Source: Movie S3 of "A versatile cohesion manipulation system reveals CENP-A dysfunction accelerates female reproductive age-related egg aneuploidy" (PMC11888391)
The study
The authors engineered mice in which the meiotic cohesin subunit REC8 carries a C-terminal FKBP12(F36V)-mClover3 tag, so that REC8 can be seen in live oocytes and degraded on demand. They use these mice to study chromosome separation errors linked to female reproductive ageing.

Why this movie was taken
It is the untagged wild-type control for a matching movie of a knock-in oocyte. No degrading drug is described for it. A single live mouse oocyte, maturing in vitro, is filmed during meiosis I. Grey: microtubules (mNeonGreen-MAP4-MTBD). Magenta: chromosomes (H2B-mScarlet). One panel, 149 frames, confocal time-lapse at 6 min intervals; the printed clock runs from 0.0 to 14.8 hrs. What event time zero marks is not stated for this movie. Stacks covered about 40 µm in 1.5 µm steps; whether frames are projections is not stated. Scale bar 10 µm.

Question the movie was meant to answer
How do the microtubules and chromosomes of a wild-type oocyte behave over meiosis I, and when do any changes occur?

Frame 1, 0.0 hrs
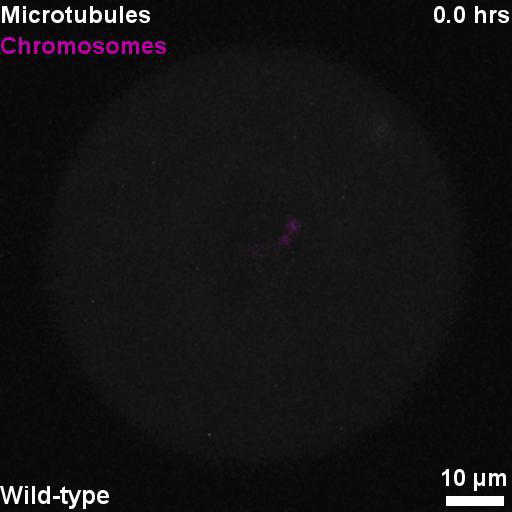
This mouse oocyte, about 70 µm across, is at or near the start of meiosis I and has no spindle yet. MAP4-MTBD, which lights up where microtubules bundle, is spread almost evenly through the cytoplasm. H2B marks only a small, faint cluster of chromatin near the cell centre. That is probably part of the chromosome set, with the rest too weakly labelled to see, so I can't count bivalents. No nuclear boundary is clear, so the frame doesn't settle whether the envelope has just broken down. One hazy microtubule focus beneath the cortex may be a microtubule-organising centre.

Mouse oocytes lack centrioles. In earlier work, many acentriolar organising centres and chromosome-driven nucleation build a microtubule ball around the chromosomes, which then becomes bipolar. Kinetochores attach over hours while REC8 cohesin holds each bivalent together. Once the checkpoint is satisfied, APC/C activation frees separase, which cleaves REC8 on the chromosome arms. Homologues part, and an actin-moved, off-centre spindle leaves one set in a small polar body. REC8 near centromeres is protected, keeping sister chromatids paired for meiosis II.

With untagged REC8, this oocyte gives the baseline for when the spindle forms, chromosomes align and homologues separate, against which the tagged oocyte can be judged.

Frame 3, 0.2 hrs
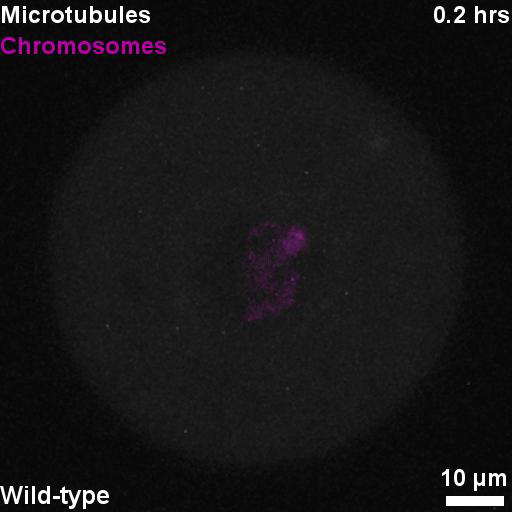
The oocyte still has no spindle, and its chromosomes appear to occupy a broad, uneven territory near the cell centre rather than the small cluster first seen. H2B now extends over roughly 10 by 18 µm, with one dense clump at the edge and looser chromatin beside it. Most of this gain is present by 0.1 hrs, around the spots visible at time zero. That supports the earlier suspicion that much of the chromatin was too dim to see. So sudden a gain probably reflects detection, focus or weak-signal compression more than 12 minutes of chromosome spreading. Individual bivalents still can't be resolved.

MAP4-MTBD shows no microtubule ball around the chromatin, so spindle assembly isn't yet detectable. A slightly darker zone beside the chromosomes could be the former nuclear region, or a nucleus still excluding the probe, so envelope breakdown remains undated. The subcortical focus persists, making a real microtubule organiser more plausible than noise, but it hasn't clearly moved inward.

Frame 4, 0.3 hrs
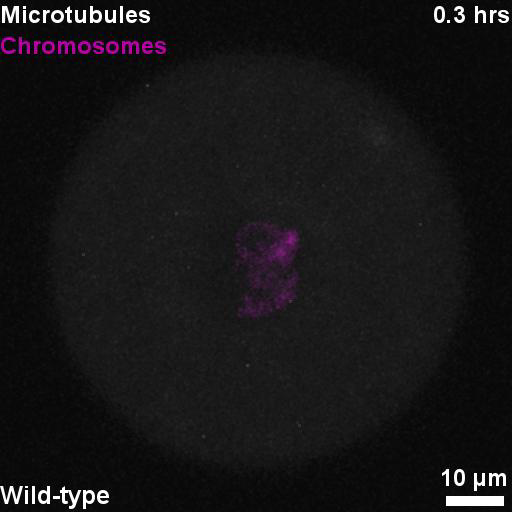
The oocyte is still in the pre-spindle stage. Its chromosomes keep roughly the same central territory, now about 11 by 16 µm, which weakens any idea that they were actively spreading earlier and fits the view that the first jump was mostly detection. Within that territory, H2B is redistributed: the compact clump at the edge is now longer and grades into the neighbouring chromatin, and a thin arc of H2B more completely borders a dark gap a few micrometres wide. Chromosomes could be loosening from a cluster, but a slight rotation or focus change would look the same over six minutes. The gap might be a nucleolar remnant, around which chromatin gathers in many mouse oocytes, though no nucleolar marker tests this.

MAP4-MTBD remains about a tenth weaker in a zone over and beside the chromatin, as expected if a nucleus still largely keeps the probe out, although the contrast is too low to draw an envelope. No bundles surround the chromatin, so no microtubule force on the chromosomes can be inferred. The subcortical focus keeps its brightness and has not moved inward.

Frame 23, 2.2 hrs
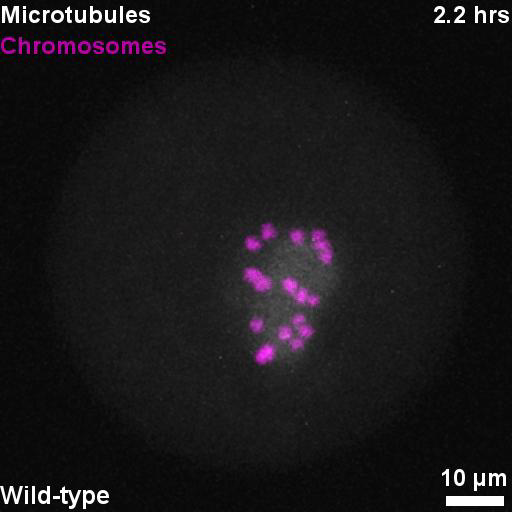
The oocyte has entered prometaphase: it has condensed its chromosomes and built its first microtubule mass, with no clear poles yet. Until 0.9 hrs H2B is diffuse, including a rounded territory about 12 µm across, probably chromatin around a nucleolus, and a zone beside it still holds less MAP4-MTBD than the cytoplasm. That zone disappears by 1.0 hrs, the best sign here that the envelope, opened by CDK1 activity, has let cytoplasm in. By 1.2 hrs H2B forms dense, bright bodies, so the earlier "loosening" was more likely uncondensed chromatin than separating bivalents.

The subcortical microtubule focus brightens from 0.4 hrs, moves inward to 0.8 hrs and apparently reaches the chromatin at 0.9 hrs, where a microtubule mass then grows. A second focus, on the opposite side, approaches and merges by about 1.4 hrs. This supports delivery of organising centres; chromosome-driven nucleation probably adds to the cloud.

The chromosomes stay clustered until 1.6 hrs, then disperse quickly by 1.9 hrs, now spanning about 24 by 15 µm. Many sit at the edge of the microtubule mass, as in earlier work where growing microtubules push bivalents outward. I count roughly 17 bodies, fewer than the expected 20 bivalents, presumably through overlap.

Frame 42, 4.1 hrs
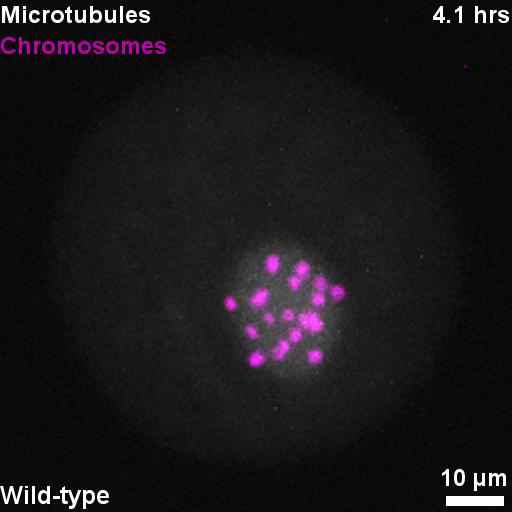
The oocyte is still in prometaphase, turning its loose first microtubule mass into a rounder ball while its chromosomes remain unaligned. The chromosome territory changes from about 24 by 15 µm to roughly 20 by 20 µm. About 20 H2B bodies separate clearly at 2.8 hrs, matching the expected 20 bivalents and supporting overlap as the cause of the earlier low count.

Chromosomes lie mostly around the rim at 3.2 hrs, then more appear over the interior by 3.8 hrs. The rim pattern recalls the prometaphase belt known in mouse oocytes, but some "interior" chromosomes could lie on the ball's near or far surface. Shuffling along microtubules, before stable end-on attachment, probably drives this.

From 3.5 hrs MAP4-MTBD extends past the chromosomes on opposite sides, and the mass is now slightly elongated, about 19 by 24 µm. Motors such as kinesin-5 may be starting to sort microtubules toward two poles, though neither pole is focused. The bivalents show no clear sign of separating.

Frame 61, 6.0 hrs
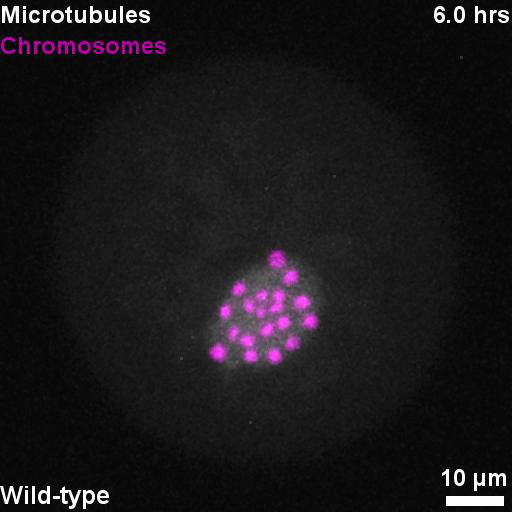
The oocyte remains in prometaphase for these two hours, reworking its microtubule mass without yet forming stable poles or a metaphase plate. The slight elongation I took as possible early bipolarity has not held its direction: the mass becomes more compact by 5.4 hrs, then stretches along a tilted axis to about 17 by 23 µm. Motors and organising centres are probably still sorting microtubules, although rotation of the whole mass could also change the axis.

The bivalents keep shifting but never congress. Several briefly form a row across the middle at 5.0 hrs, then lose that order, and at 6.0 hrs some still sit at both ends of the long axis. I count about 19 well-spaced bodies, so homologues probably remain joined by REC8 cohesin.

MAP4-MTBD looks somewhat stronger within the mass at 6.0 hrs, suggesting denser microtubules. A faint extension beyond one end could be a bundle or organising centre, but is too weak to call a pole.

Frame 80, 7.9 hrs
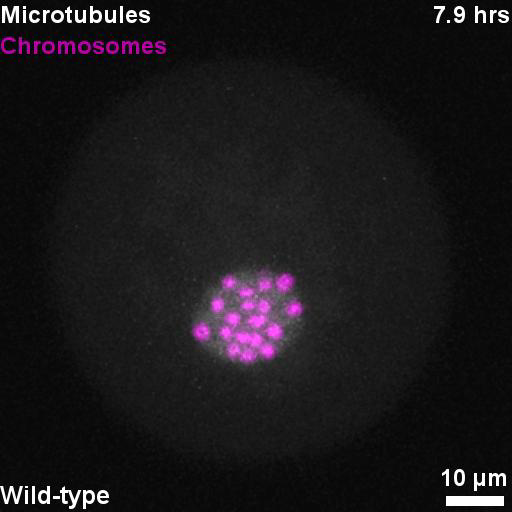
The oocyte packs its chromosomes and microtubules into a more compact, rounder array, still with no anaphase. The tilted elongation fades by about 7.0 hrs, leaving a mass roughly 19 by 17 µm, so it was not the start of a stable, side-on bipolar spindle. The faint extension has also gone, weakening the idea that it was a pole.

The bivalents change places less after 7.0 hrs: those at the rim largely keep their neighbours, while several interior ones crowd toward one side by 7.6 hrs. Such slower shuffling could mean that kinetochores are gaining more stable microtubule attachments. It also raises an alternative to my "never congress": the spindle may be pointing toward the viewer, so that a forming plate appears face-on as a disc. Without depth, that and an unaligned ball look alike.

About 18 bodies remain distinguishable, some touching, with no separating sets, consistent with REC8 still holding homologues together. The array stays off-centre but makes no clear move to the cortex.

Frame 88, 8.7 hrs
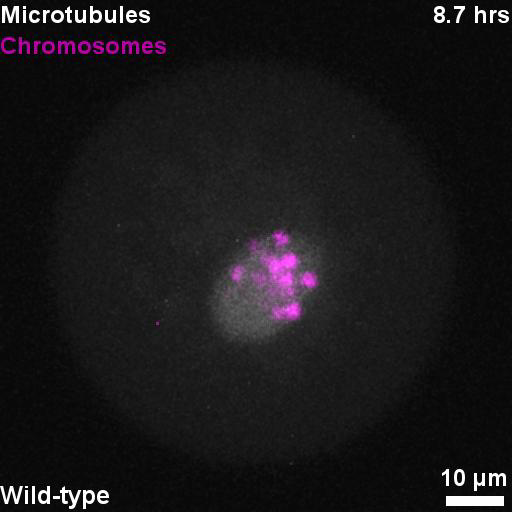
The oocyte's spindle is probably turning from nearly end-on toward side-on, showing a bipolar form that had been hidden. The bivalents keep a disc-like arrangement to 8.2 hrs, then shift together toward one side of the microtubule mass, fastest from 8.4 to 8.6 hrs. By 8.7 hrs most visible H2B forms an uneven band across a MAP4-MTBD body about 24 by 16 µm, with a broad microtubule half on one side and a fainter extension on the other.

This strengthens the face-on plate idea and means "never congress" was probably too strong. Independent congression toward one side is possible, but such a rapid, collective change fits rotation better. The faint cytoplasmic texture on the far side stays within about 1 µm over 18 minutes, which argues that the spindle turns within the oocyte, though rolling in depth isn't excluded.

Fewer bodies are distinct, several are dim, and total H2B falls to a little over half its 8.2 hrs level. Part of the array has probably moved beyond the imaged depth, so alignment can't be judged. No second set appears, so there is no evidence of anaphase. The array has moved several micrometres toward the oocyte centre, not the nearest cortex, so this is not yet the migration expected before polar body formation.

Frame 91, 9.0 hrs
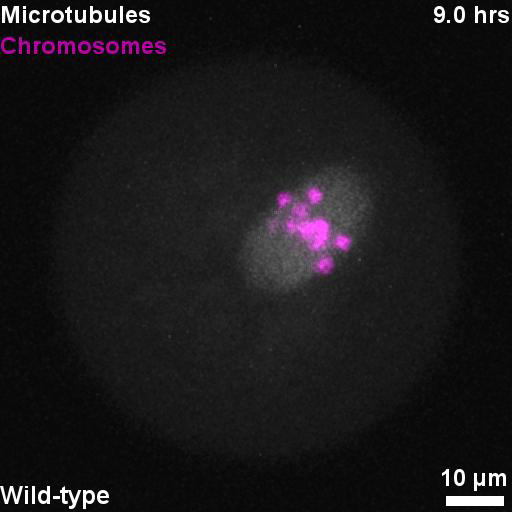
The spindle is now clearly bipolar in side view, and it is moving lengthwise toward the cortex, possibly the start of migration. MAP4-MTBD forms two similar halves around the chromosomes, about 28 by 15 µm overall. The half that was faint emerges fully, as expected if the spindle finished turning side-on, though microtubule growth could contribute.

The chromosomes shift about 10 µm and the microtubule mass about 11 µm in the same direction, so the advance isn't just the second half becoming visible. Movement speeds up between 8.8 and 9.0 hrs, bringing the leading pole to roughly 11 µm from the cortex. In other work, actin drives such migration, but actin is unlabelled here and rolling of the whole oocyte could mimic it. The earlier shift toward the oocyte centre, which I discounted, may have been its beginning.

The visible bivalents lie in a central band, with a few outside it. Total H2B is still only a little over half its 8.2 hrs level, after dipping lower at 8.8 hrs, so many chromosomes probably remain beyond the imaged depth and I can't say how well the whole set is packed. Homologues show no separation into two sets, so this looks like late prometaphase or metaphase I.

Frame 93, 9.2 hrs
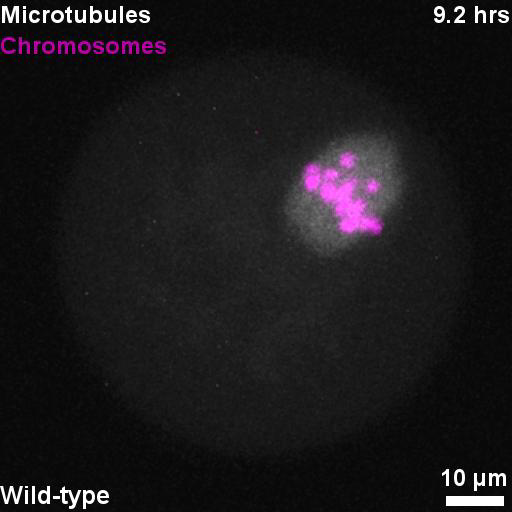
The spindle keeps moving pole-first toward the cortex, but its speed keeps whole-oocyte rolling a serious alternative to active migration. The chromosomes move about 8 µm in 12 minutes, roughly 0.7 µm/min; the oocyte outline drifts only 1 to 2 µm, and the leading pole closes to roughly 5 µm from the edge. In other work, spindle speed in mouse oocytes was fairly constant before anaphase (PMC7341875), so this acceleration is not what simple pre-anaphase migration predicts. An oocyte rolling in the dish could both turn an end-on spindle side-on and carry it outward, so my dating of migration onset near 9.0 hrs is now less secure.

MAP4-MTBD still marks two halves, though the spindle looks shorter and broader, about 24 by 17 µm, probably from tilt or some compaction.

Total H2B climbs to about four fifths of its 8.2 hrs level, so chromosomes are coming back into the imaged depth. That probably helps make the fuller band at 9.1 hrs and adds the bodies, at least two, on the leading side by 9.2 hrs; a tilted plate or incomplete congression could do the same. No matching second set appears, so homologues are probably still joined.

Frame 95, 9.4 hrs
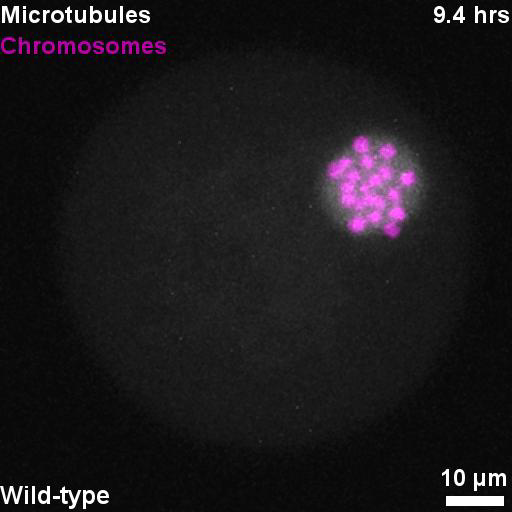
The spindle has probably swung back towards end-on, so its chromosome plate is seen face-on rather than scattering. By 9.3 hrs the bivalents have opened from a band into a disc about 15 by 17 µm, and to 9.4 hrs they keep nearly the same neighbours. MAP4-MTBD also goes from two halves to one round mass about 17 to 20 µm across. Foreshortening explains both changes better than chromosomes leaving the plate and microtubules disassembling within minutes. Tilt probably also explains some bivalents I placed on the leading side at 9.2 hrs. Total H2B is back to its 8.2 hrs level, so no chromosome was lost; part of the array had been out of the imaged depth.

The chromosomes move another 5 µm outward, mostly by 9.3 hrs. Whole-oocyte rolling could turn the array from end-on to side-on and back. A rigid roll, however, should leave an end-on spindle about as far from the oocyte's centre line as before, and the chromosomes now lie about 21 µm from it, against 9 to 10 µm in the earlier end-on view. Unless either view is well short of end-on, the spindle has also moved inside the oocyte, so migration and rolling both stay open.

About 18 bodies are distinguishable, consistent with intact bivalents in metaphase I or just before, although an end-on view could hide early homologue separation.

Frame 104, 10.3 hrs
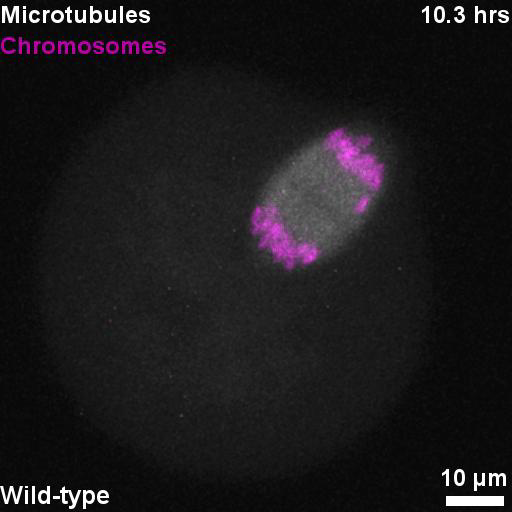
The oocyte has entered anaphase I, and its homologous chromosomes have parted. Through 9.8 hrs about 20 large, evenly spaced bivalents hold a face-on plate, and at 10.0 and 10.1 hrs they stay large as the spindle tilts toward side view. This makes the early, hidden separation I allowed for at 9.4 hrs unlikely. By 10.2 hrs smaller, dimmer H2B bodies spread through the spindle, as expected if separase has cut arm REC8 and each bivalent has split, so the split itself appears within one six-minute step.

By 10.3 hrs two sets lie about 19 µm apart. Continued tilting probably exaggerates that jump, because an oblique view would overlap sets already separating. MAP4-MTBD fills the space between them, where sliding microtubules probably help elongate the spindle, now about 32 by 15 µm.

One H2B body trails the cortex-side set by several micrometres, possibly a lagging chromosome that may still catch up. The outer spindle end lies at the oocyte's edge, perhaps already bulging, but no furrow is clear.

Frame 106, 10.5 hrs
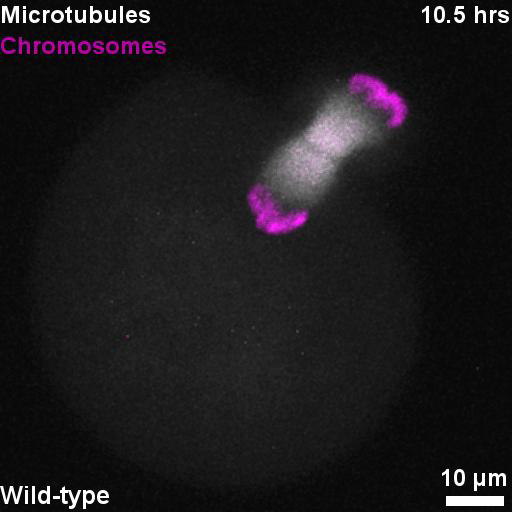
The oocyte moves from anaphase I into cytokinesis, pushing one set of homologues out into a forming polar body. The sets part from about 19 to 25 µm by 10.4 hrs and 27 µm by 10.5 hrs. The outer set moves outward about 11 µm and the inner one follows it by 2 to 3 µm, so the spindle as a whole shifts outward while it elongates, projecting beyond the oocyte's former edge. In other work, actin built by formins drives the spindle into the cortex after anaphase starts and makes it protrude (PMC6168559); actin is unlabelled here.

The lagging H2B body reaches its set by 10.4 hrs and no chromatin is left behind, so it was only slow. Both sets also pack into smoother arcs.

MAP4-MTBD brightens in the midzone, indicating denser, bundled microtubules. A thin dark line crosses its middle, probably packed antiparallel overlap that excludes the probe. The faint H2B-channel signal there is probably bleed-through. The midzone narrows from about 13 to 7 µm mostly after 10.4 hrs, as the oocyte outline indents beside it, probably squeezed by an actomyosin furrow. Cytokinesis isn't yet complete.

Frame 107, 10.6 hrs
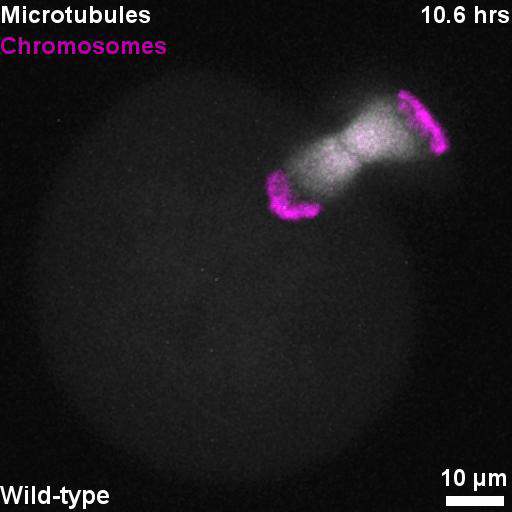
The oocyte carries on with cytokinesis, while anaphase separation has nearly stopped. The two homologue sets stay about 27 µm apart, after gaining several micrometres in the preceding minutes, so midzone sliding has probably slowed unless changing tilt hides further lengthening. The waist of the MAP4-MTBD midzone narrows from about 7 to 5.5 µm, and the polar-body half now flares outward from it, as expected if an actomyosin furrow is tightening around the bundles. The dark line persists at the waist, supporting a stable antiparallel overlap, but microtubules still cross it, so the cells aren't separated.

The outer set flattens into a thin plate about 12 µm long, perhaps pressed against the polar body cortex, while the inner set remains cupped. Neither leaves chromatin behind.

The spindle also swings by about 17°, carrying its waist along the oocyte's edge. Whole-oocyte rolling probably contributes, but the axis turns more than the waist's position does, so the polar body may also be tilting.

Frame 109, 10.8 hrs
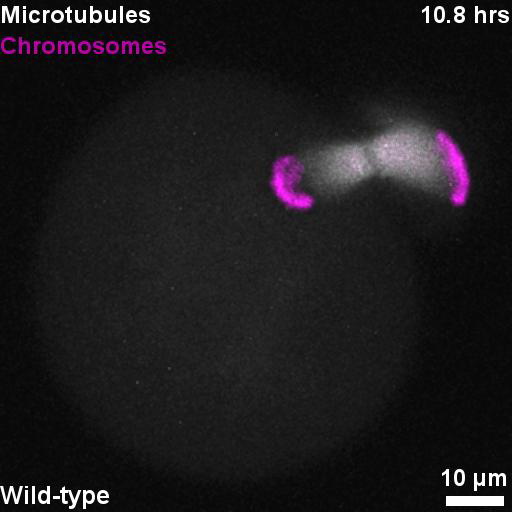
The oocyte is still in cytokinesis, and its spindle is pivoting about the polar body neck, so the two halves no longer lie in line. The axis between the homologue sets turns another 24° or so. The outer set swings one way around the oocyte, while the inner set drifts slightly the other way and toward the cortex. In-plane rolling would carry both the same way, so the polar body is probably leaning over on its neck, perhaps pushed by furrow tension or the zona pellucida, neither labelled.

The sets stay about 27 µm apart to 10.7 hrs, then reach nearly 29 µm by 10.8 hrs: after a pause, midzone sliding may be resuming slowly, although tilt could contribute. The waist barely narrows, and its dark line persists, consistent with a stable antiparallel overlap.

MAP4-MTBD thins toward the inner set but fans broadly toward the outer one, perhaps because oocyte-side microtubules disassemble first, or leave focus. The inner set tightens into a hook.

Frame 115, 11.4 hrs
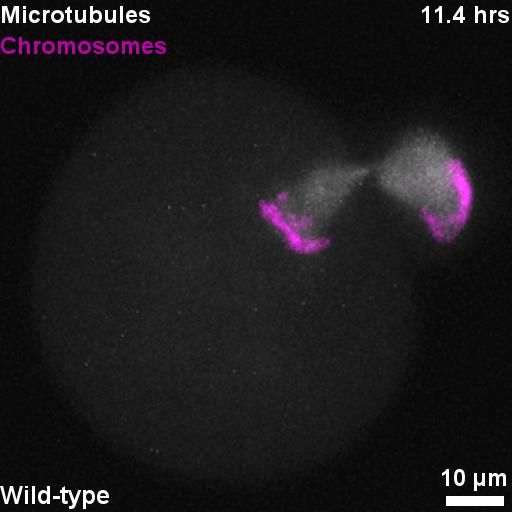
The oocyte is finishing furrow ingression, squeezing the spindle midzone into a probable midbody. The MAP4-MTBD waist narrows only slightly until 11.2 hrs, then falls to about 1.5 µm by 11.4 hrs, so constriction is mostly late. The dark line becomes a near-complete gap, with the oocyte-side bundles tapering to a point beside it. Dense midbody material could exclude the probe here, so a gap alone doesn't show abscission.

The homologue sets keep parting slowly, from about 29 to 31 µm by 11.2 hrs, so midzone sliding probably continues until the neck closes. The spindle then folds sharply there, to about 120°, which helps bring the sets back to 28 µm in a straight line. Both sets swing 6–8 µm to the same side while the neck moves much less, which fits bending better than rolling. The inner set ends deeper in the oocyte, reversing its earlier drift toward the cortex.

MAP4-MTBD dims, probably from microtubule disassembly. The inner hook opens into a ragged plate about 13 µm long, and the outer set curls at one end. Chromosomes may be loosening as spindle forces change, although tilt could contribute.

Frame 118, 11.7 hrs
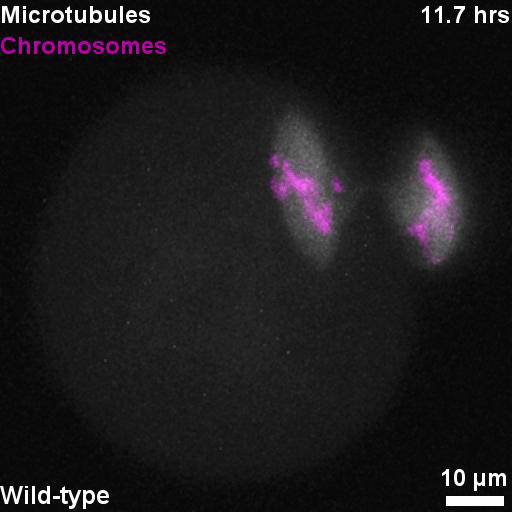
The egg replaces its meiosis I midzone with a meiosis II spindle within about 18 minutes. MAP4-MTBD fades from the neck-side bundles as new microtubules appear along the inner chromosomes and beyond both ends of the set. By 11.7 hrs they form a tapered body about 28 by 11 µm, roughly crosswise to the old spindle axis. H2B stays in condensed clumps, fitting the known direct passage between meiotic divisions, with CDK1 activity rising again and no interphase. Chromosome-driven nucleation and reused midzone tubulin probably both contribute.

The chromosomes lie obliquely along this spindle, with no plate yet. One body shifts along its cortex-facing edge, suggesting early attachment movements.

The polar body's microtubule fan also becomes lens-shaped, perhaps through similar self-organisation in shared cytoplasm. Only a faint bridge remains, but abscission isn't shown. The sets come from about 28 to 23 µm apart and the fold at the neck opens, probably as the stiff midzone disappears.

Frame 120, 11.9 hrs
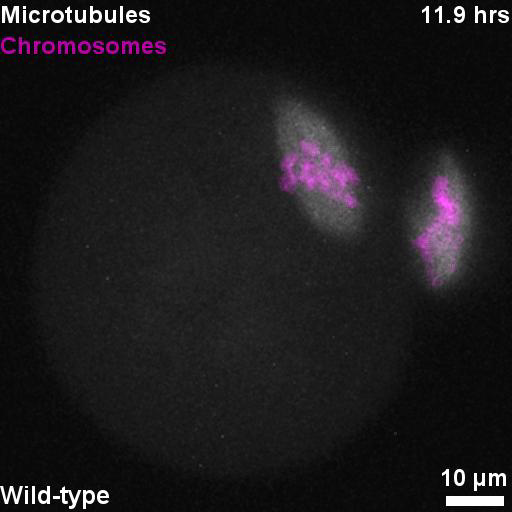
The egg is shaping and positioning its meiosis II spindle, while its chromosomes begin to gather without yet forming a metaphase plate. MAP4-MTBD now outlines a smoother spindle, still about 28 µm long, with two chromosome-free halves. H2B changes from an oblique string into separate clumps by 11.8 hrs, then a broader cluster across the middle, and the cortex-facing outlier rejoins the others. Motors and early kinetochore attachments probably drive this: the chromosomes' spread along the axis falls from roughly 12 to 10 µm, a first sign of congression, while their broadening across it could partly come from rotation about that axis.

The spindle shifts roughly 4 µm toward the cortex and swings some 12 to 17°, lying closer to parallel with it, the usual meiosis II position. In other work, actin-driven streaming holds it there. The polar body moves the opposite way around the egg's edge, so in-plane rolling alone doesn't explain both.

The polar body's neck-side microtubules fade and the bridge is no longer visible, which fits abscission but doesn't prove it. Its H2B stays condensed.

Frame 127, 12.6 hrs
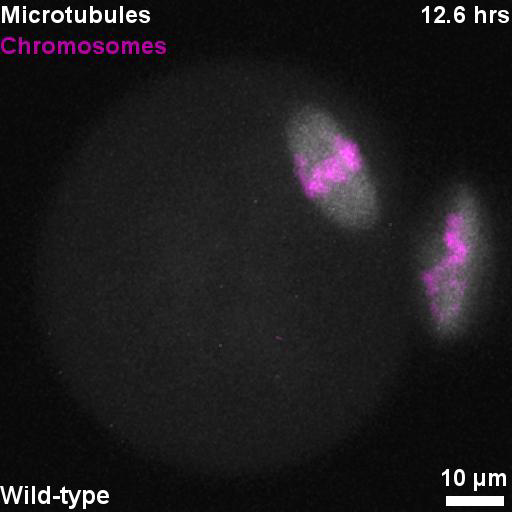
The egg is aligning its chromosomes on the meiosis II spindle, moving from prometaphase II toward metaphase II. H2B draws in steadily rather than in one late step: its spread along the spindle axis falls from roughly 10 to 7 µm by 12.1 hrs, then to about 6 µm as a crosswise band forms by 12.5 hrs. Rotation about that axis could not cause this, so congression is now much better supported. Sister kinetochores are probably attaching to opposite poles, resisted by protected centromeric REC8. Some H2B still lies off the band at the egg-interior edge, so alignment isn't complete.

MAP4-MTBD shows a slightly shorter spindle, about 24 µm, with blunter ends resembling the barrel typical of acentriolar spindles. It swings about 20° by 12.1 hrs and most of the way back by 12.6 hrs, suggesting that its cortical position is not rigid.

The polar body drifts about 7 µm farther around the egg without a visible bridge, consistent with separation. Its microtubules persist, but its chromosomes form no plate.

